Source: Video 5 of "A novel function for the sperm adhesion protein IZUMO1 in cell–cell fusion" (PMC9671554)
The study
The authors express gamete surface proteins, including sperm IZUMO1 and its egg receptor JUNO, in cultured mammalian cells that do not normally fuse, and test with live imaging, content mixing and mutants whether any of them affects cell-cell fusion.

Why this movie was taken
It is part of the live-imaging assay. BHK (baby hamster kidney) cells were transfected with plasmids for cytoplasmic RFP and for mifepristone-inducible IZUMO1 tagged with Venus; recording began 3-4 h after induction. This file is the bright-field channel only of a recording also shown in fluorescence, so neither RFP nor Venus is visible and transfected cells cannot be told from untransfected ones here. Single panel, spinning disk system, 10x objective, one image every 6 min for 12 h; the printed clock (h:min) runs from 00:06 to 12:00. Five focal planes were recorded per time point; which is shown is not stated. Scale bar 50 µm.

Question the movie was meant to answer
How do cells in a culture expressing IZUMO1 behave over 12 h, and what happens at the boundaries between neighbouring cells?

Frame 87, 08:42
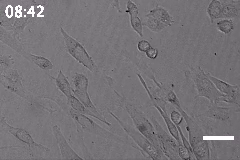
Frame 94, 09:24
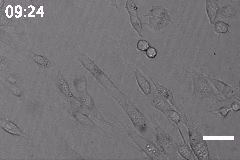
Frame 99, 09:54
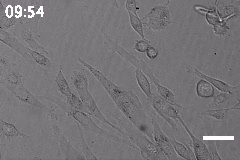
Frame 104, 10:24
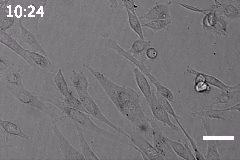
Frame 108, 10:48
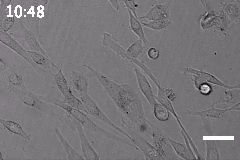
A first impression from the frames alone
Fully separated sisters meet and become one lasting body, with their nuclear regions brought together. Seen: after a clear gap at 07:12-08:42, facing lamellae join at 08:48-09:00, the upper granular region travels about 40-50 µm toward the lower body by 09:48, and one outline persists to 12:00. Known: BHK cells do not normally fuse, and nuclei in many syncytia are gathered by microtubule motors. From the notes: both cells carry IZUMO1-Venus before contact and two dimmer ovals share one outline. Inference: fusion is the best reading, and the travel of roughly 1 µm/min looks like active nuclear gathering in a shared cytoplasm. Two cautions matter. Sisters are likely to share the same RFP, so content mixing between them is hard to prove. Also, similar single outlines elsewhere in this movie came apart after one to two hours, although this one lasts more than two hours and to the end.

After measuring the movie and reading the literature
Separated sister cells rejoin and draw nuclei together
One pair of sister cells making the sperm protein IZUMO1 parted, met again about an hour and a half later and pulled into one lasting body; the paper already shows this pair as its example of fusion, and only the measured convergence of the nuclei is extra.

This rests on one pair of cells, and three tests it needs are missing. Cytoplasmic mixing across the join cannot be tested: the visible label is a membrane protein made by both sisters, and no RFP is detectable. A faint strand across the gap cannot be ruled out, because both fluorescence videos are clipped to a flat background. Nuclei and microtubules are unlabelled.

What is seen is clear. After mitosis at about 03:24 the sisters stay joined by a taper until about 07:06, when it parts and both ends recoil. A wide gap follows, visible in five focal planes at 07:48. Facing lamellae meet at about 08:48; the Venus neck is a tenth of the dimmer body at 09:00 and level with it by about 09:40. The joined body shortens from 227 to about 74 µm and is still one at 12:00. Drift does not explain it.

Two details of the first reading need correcting. The granules travel about 89 µm by 09:48, not 40-50. They are also not the nucleus, which is a separate oval about 18 µm ahead of them. The nuclei do converge, from about 150 to 34 µm in an hour, mostly by the upper one at 1.7 µm/min. It leads its own rear edge, but it was already moving before contact, so migration or retraction could carry it.

Several results count against a wider claim. Of two sister pairs scored in which both cells became Venus-positive, one rejoined; the other was still two bodies at the end, though bright for only about an hour. Brightness was equalising before contact. A Venus band between the nuclei could be an unfused boundary, although it starts beside the lower nucleus. The EFF-1 sisters end in the same form but stay bridged in the frames viewed. I put fusion of this pair at about 65%; its cause and the nuclear mechanism are untested here.

The event is in the paper. Fig 3A and the legends of Videos 3 and 6 use this pair as the IZUMO1 example. Reviewers raised tethers and failed cytokinesis. The authors answered with cell-cycle block (Fig S1D), content mixing and stills of a non-sister pair. The nearest paper I opened is therefore the source itself, and what remains is a convergence rate from one pair. Separately coloured cells, or photoconversion with nuclear and microtubule labels, would decide it.

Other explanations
(1) Adhesion or overlap without membrane merger, about 20%. For: a bright transverse Venus band lies between the nuclei from f95; IZUMO1 accumulates at interfaces with JUNO cells (PMC9187738 abstract). Against: the first patches (f93-94) sit beside the lower nucleus, about 17-24 px from the neck minimum, similar clumps form at both far ends, and no bright-field line matches. (2) Persistent thin tether re-expanding, or late abscission failure, about 15%. For: sisters stayed joined 3.5 h after division; a dim strand cannot be excluded; two reviewers raised it; the EFF-1 pair stays bridged. Against: both ends recoil and a wide gap opens. (3) Ordinary migration of the upper cell gives the travel without a nuclear motor: not excluded. (4) Drift, focus or display artefact: excluded.

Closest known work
Nearest, opened: PMC9671554 (the source). Same pair, same event, called fusion; what is left is only the timing of nuclear convergence in that pair. PMC10883674 (passages read): sperm-induced BHK fusion filmed over 1 h, fusion within 10-15 min; no sister re-fusion or nuclear gathering in the passages seen. PMC9187738 (passages read): IZUMO1/JUNO accumulate at contacts; bears on the adhesion rival. Abstract only: PMC4751386, osteoclast polyploidy by incomplete cytokinesis as well as fusion; PMC2788420, centrosome proteins on non-muscle nuclei after fusion with myoblasts. Nuclear gathering in syncytia is established knowledge to me, but the searches gave no paper I opened that measures it. Yu 2015 and Chan 2022, cited by the authors for fusion after cytokinesis, were not opened.

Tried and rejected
RFP in Video 3: none detected, so no mixing test. Venus equalisation as a mixing test: rejected, it began before contact. Strand test in the gap: uninformative because of clipping. Second Venus-positive sister pair: did not rejoin, counted against generality. Speed control: six features, fastest 0.9 µm/min, but some tracks may have locked onto background (the separating upper sister barely moved in its track), so I no longer use it as support. Axial dip detection is spurious in the dark gap before f88; nuclei were assigned by agreement with enlarged Venus images. The reader's remark that similar outlines elsewhere came apart was not verified.

